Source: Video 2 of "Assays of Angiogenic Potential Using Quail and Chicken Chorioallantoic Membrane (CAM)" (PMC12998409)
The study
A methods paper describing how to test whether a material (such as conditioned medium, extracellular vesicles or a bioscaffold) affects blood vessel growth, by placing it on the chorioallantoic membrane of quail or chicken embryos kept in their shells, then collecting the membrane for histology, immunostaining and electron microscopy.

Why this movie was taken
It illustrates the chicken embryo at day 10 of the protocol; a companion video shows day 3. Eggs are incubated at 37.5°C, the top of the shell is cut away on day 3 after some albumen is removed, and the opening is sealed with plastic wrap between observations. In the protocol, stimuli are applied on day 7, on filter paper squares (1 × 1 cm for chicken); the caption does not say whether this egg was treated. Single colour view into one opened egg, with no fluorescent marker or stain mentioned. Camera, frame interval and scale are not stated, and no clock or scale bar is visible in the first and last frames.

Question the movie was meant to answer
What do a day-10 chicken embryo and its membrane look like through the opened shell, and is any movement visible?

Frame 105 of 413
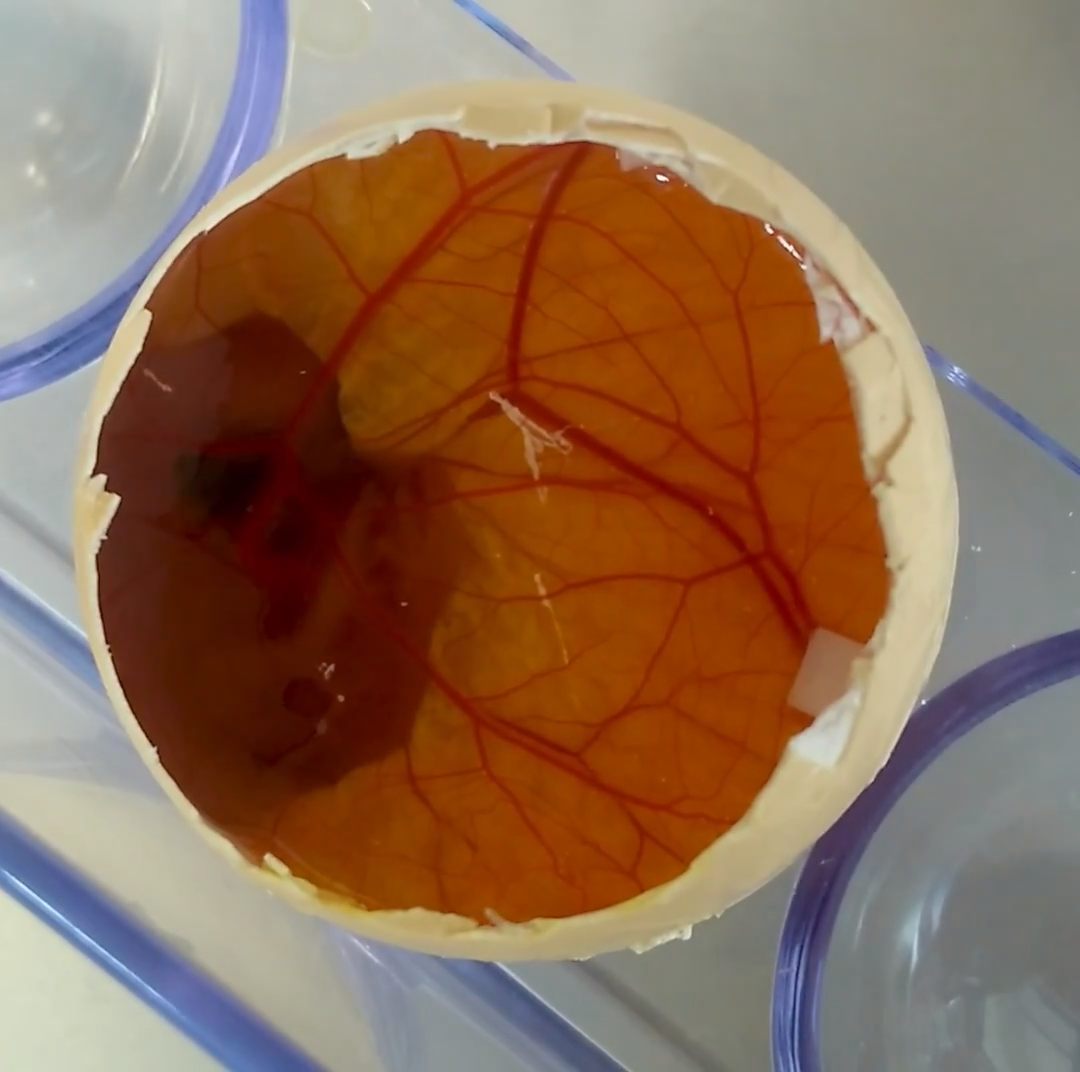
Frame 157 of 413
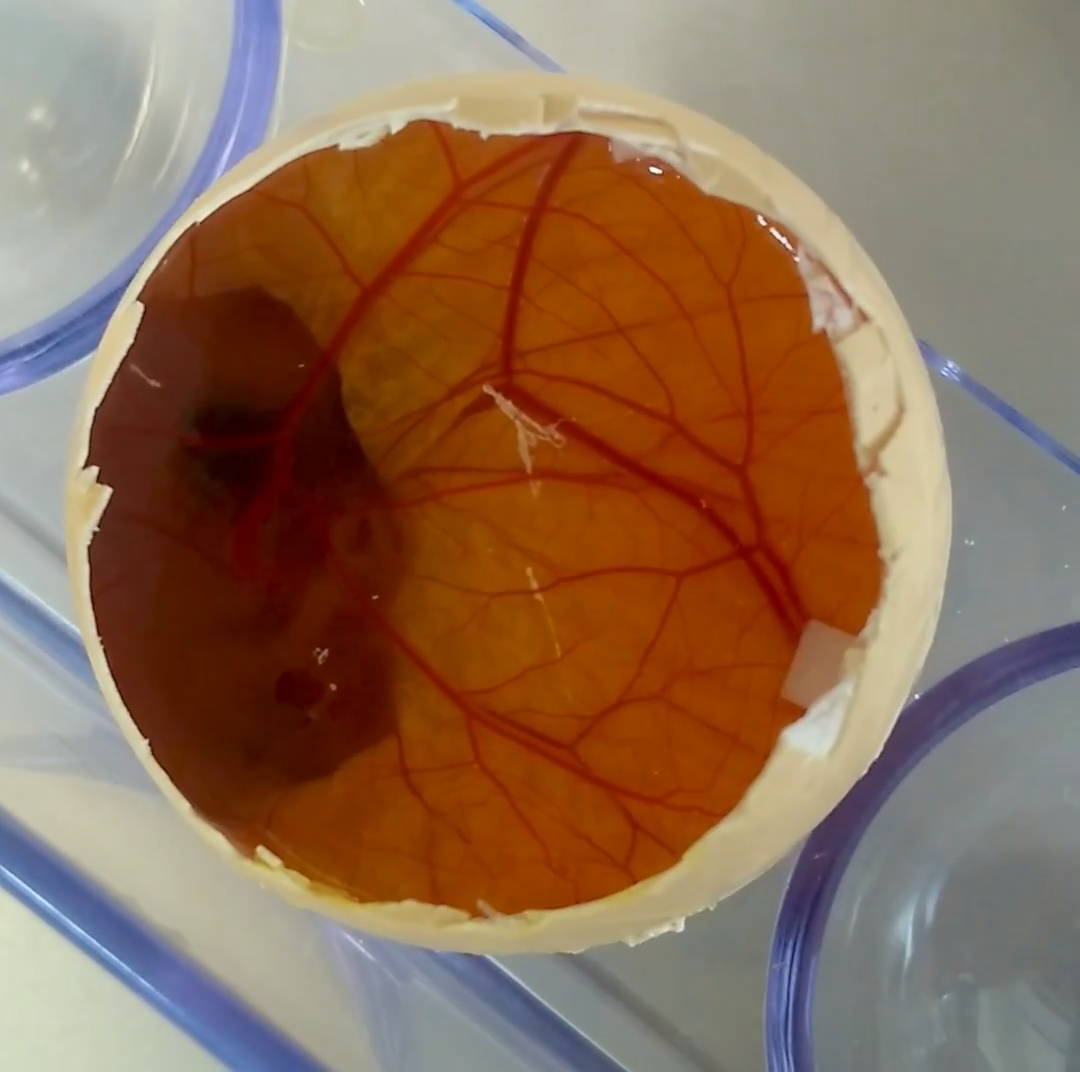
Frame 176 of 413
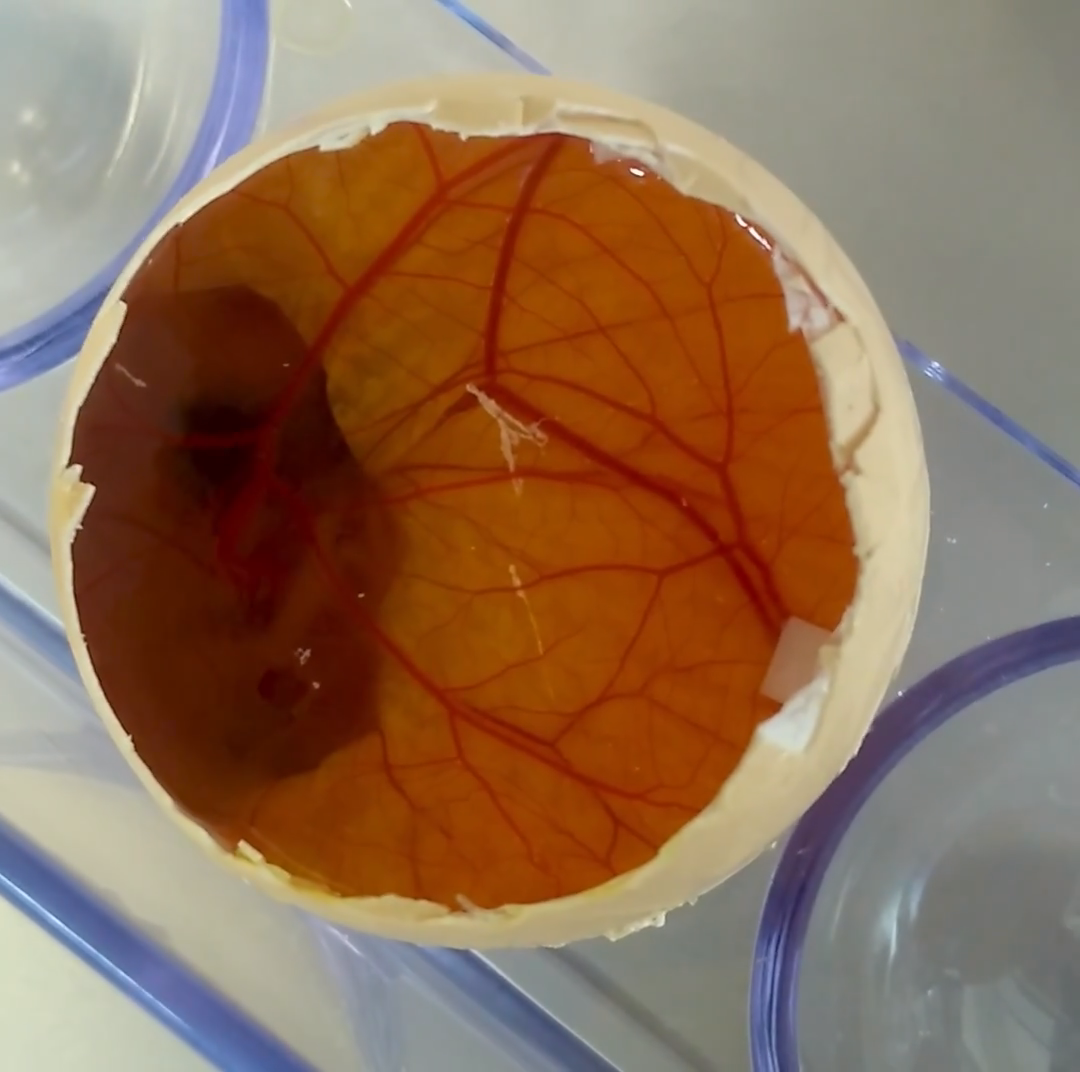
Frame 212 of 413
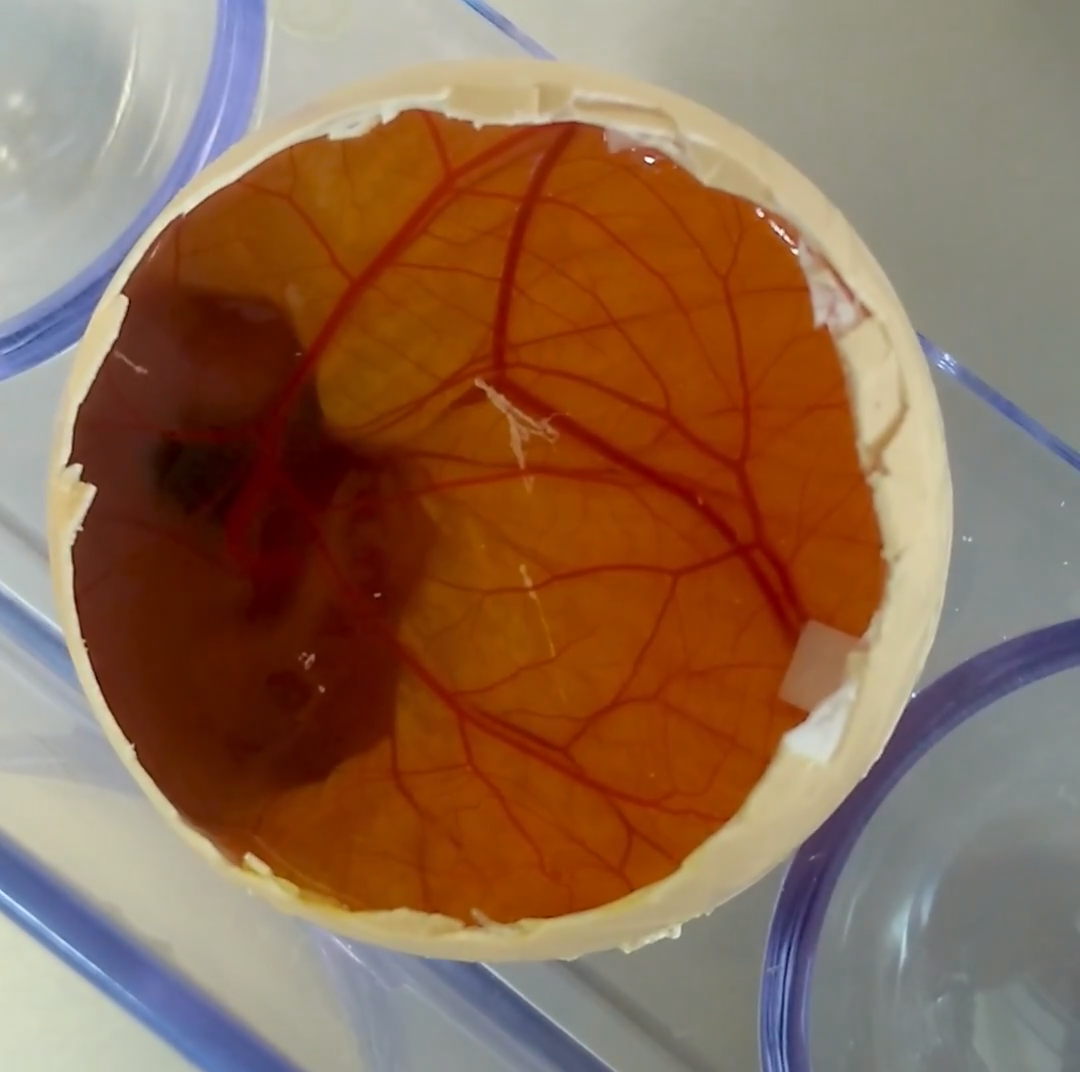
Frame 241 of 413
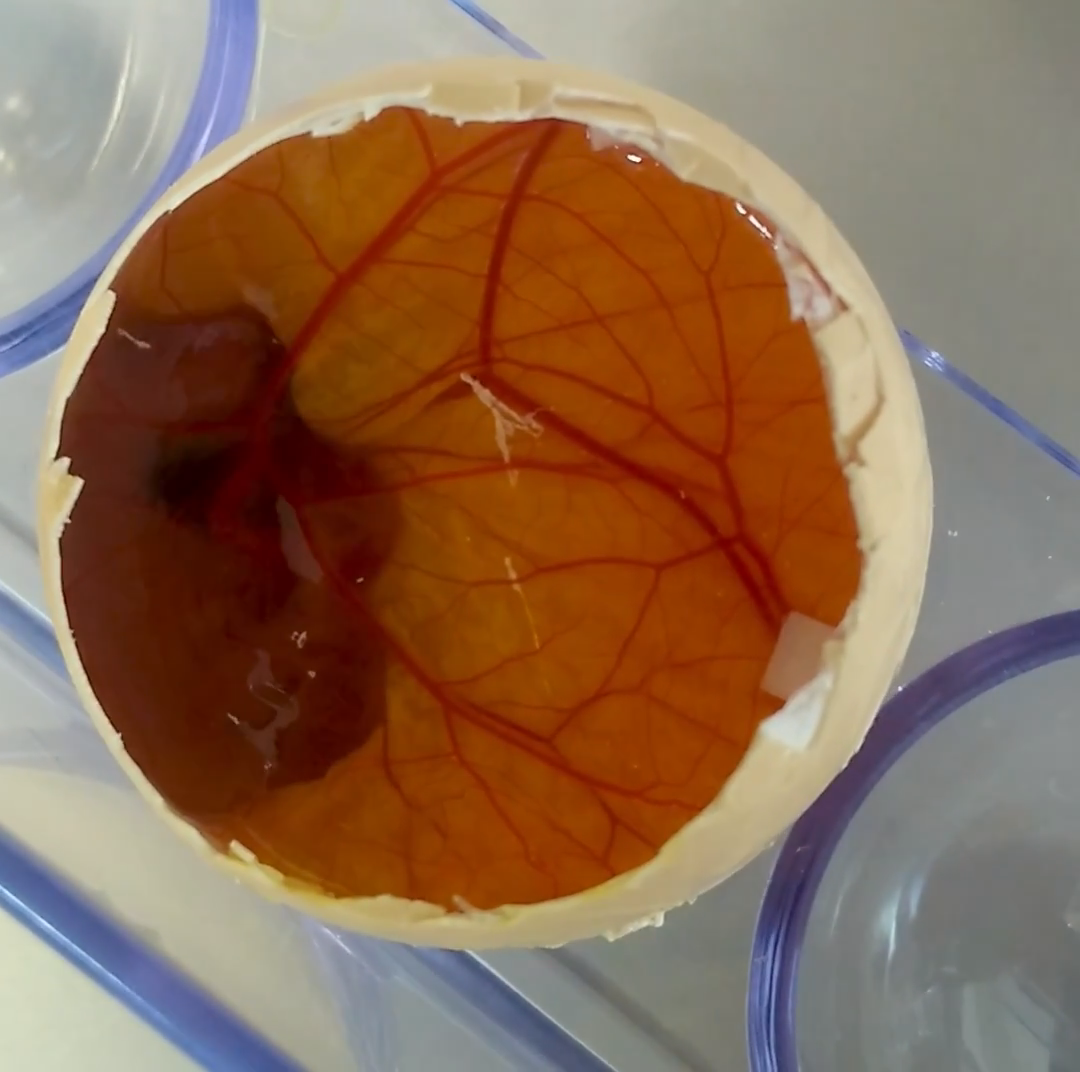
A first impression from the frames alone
Limb movements may be timed to the turning points of the slow body swing. Seen: the head lobe is farthest in at about 88, 231 and 369. A limb event follows each time: the loop opens into pale bands by about 95-105, a straight band snaps into view at 246-249, and a second set of digits swings in at 381-387. The last two lag the head's turning point by about 12-18 frames. The toe spread from about 326 likewise follows the outward extreme at about 311. Known: chick embryos of this age show spontaneous spinal motor episodes (PMC1855078). Inference: limb activity may share a driver with the body swing, or body motion or amniotic squeeze may prompt limb movement. If so, the slow and fast movements are linked rather than independent. Only three or four events exist and they were picked after the fact, so chance is a serious alternative.

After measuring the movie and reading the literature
Chick limb kicks show no clear sway timing
A 10-day chick embryo sways slowly and, in the second half of this short film, moves its limbs quickly, but the limb movements fall at many points of the sway, so one film of one embryo shows no timing between the two and cannot rule out a weak one.

The decisive tests, a longer clocked film, more embryos and a paralysed embryo, cannot be run here. What follows comes from one embryo with three inward turns of the sway and one limb bout. The result is a failure to find a link, not proof that none exists.

The embryo does sway slowly and its limb does move fast. With camera motion removed, the head edge turns inward-most at frames 87, 232 and 367, close to the reader's values, and outward-most at 33, 194 and 310. Vessels pulse at 0.12 cycles per frame; a day-10 membrane artery at 3.2 Hz would make one sway about five seconds, by inference.

The timing claim does not hold up. The first of the reader's events is a posture: a folded loop with bands, probably a folded foot, is visible by 78-82, before the turn, and hardly changes to about 110. Motion in the 20 frames after that turn is 1.14 pixels per frame, against 2.81 and 2.43 after the other two. The later events are real, with digits plainly resolved, but they are moments in a long bout with runs at 231-238, 246-258, 263-275, 298-322, 354-366, 379-399 and 404-408. Five of eight peaks fall more than 20 frames after the last inward turn. Three fall within 20, where 1.7 are expected (p=0.20). Changing the threshold, the window and the event definition gave 48 tests, with p from 0.10 to 0.87.

Some measurements lean the other way. Two of three inward turns have a limb peak within 20 frames, the bout begins at the turn at 232, and late-half motion is highest just after the inward turn. The exact start is uncertain, because the control membrane also moves at 228-232, and at lower thresholds there are early bumps near 23 and 123. I therefore leave about one chance in five for some coupling.

The ordinary account is a body sway, perhaps from the amnion, which contracts on its own in birds at about 25 per minute, beside limb movements of the kind described at day 9 and episodic spinal activity. The amnion is not seen and the sway is slower than that rate, so the cause is untested. The head swings before 231 while the limb stays folded, so limb kicking is not needed for the sway.

The source passages and figures opened do not mention or plot movement, and the day-3 movie has no limbs. Interest is low.

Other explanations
1. Shared neural driver, or limb onset triggered by the body turn (reader's idea). For: 2 of 3 inward turns have limb peaks within 20 frames, the bout starts at the turn at 232, and late-half motion is highest just after the inward turn. Against: the turn at 87 evokes nothing; 5 of 8 peaks lie later; p=0.10-0.87 over 48 choices. About 20%.
2. Sway and limbs are both skeletal, the struggling body moving the head. For: the sway is irregular, with a long plateau at about 100-200. Against as the sole account: the head swings before 231 while the limb stays folded. About 6%. Not excluded for the sway itself; needs paralysis.
3. Limbs only become visible, or seem to move, as the body rolls. For: explains the folded loop at 78-120 and detector bumps near 23 and 123. Against for the later events: digits change shape and sweep at 246-275 and 381-396. About 3% as a full account.
4. Camera or splice artefact. For: the control patch also rises at 22-31 and 228-232, so small bumps there are not trusted. Against: no repeated frames, registered background, gradual change over 232-237. About 1%.

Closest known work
Nearest opened: PMC2700958 (passages), which states that limb movements are slow (0.2-2 Hz) at day 9, citing kinematic studies. Same: spontaneous limb motility near this age. Differs: its own data are the final week, and no body-sway timing was seen in the passages read.
PMC9574641 (passages): bird amnion contracts rhythmically and autonomously, about 25 per min. Same: a candidate cause of the sway. Differs: no limb timing in the passages read.
PMC1855078 (passages): spinal slices, days 8-11; episodes of rhythmic discharge separated by longer quiet periods. Same: bout-and-pause pattern. Differs: no moving body.
PMC6158208 (passages): cites Wu et al. 2001, 'embryo movements and amnion contractions in the chick', the closest title; not opened, so its result on coupling is unknown to me.
PMC4696805 (passages): 3.2 Hz membrane artery pulse, used only as a clock.
PMC5292730, PMC3574849: no passage on this timing found.
What is left as new: nothing established. Whether limb bouts begin at a sway turn stays an open question.

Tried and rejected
Trunk-edge tracking by threshold and gradient jumped between edges; not used for tests. The threshold head tracker was noisy and was replaced by a gradient tracker. Raw difference energy is contaminated by the trunk edge crossing the window, so affine-residual flow was used. The whole-movie phase test is dominated by the late rise and is uninformative. Limb autocorrelation has only a weak peak (0.13 at 11 frames), so no limb rhythm is claimed. Lower limb thresholds add early bumps that coincide with control movement or the trunk edge.

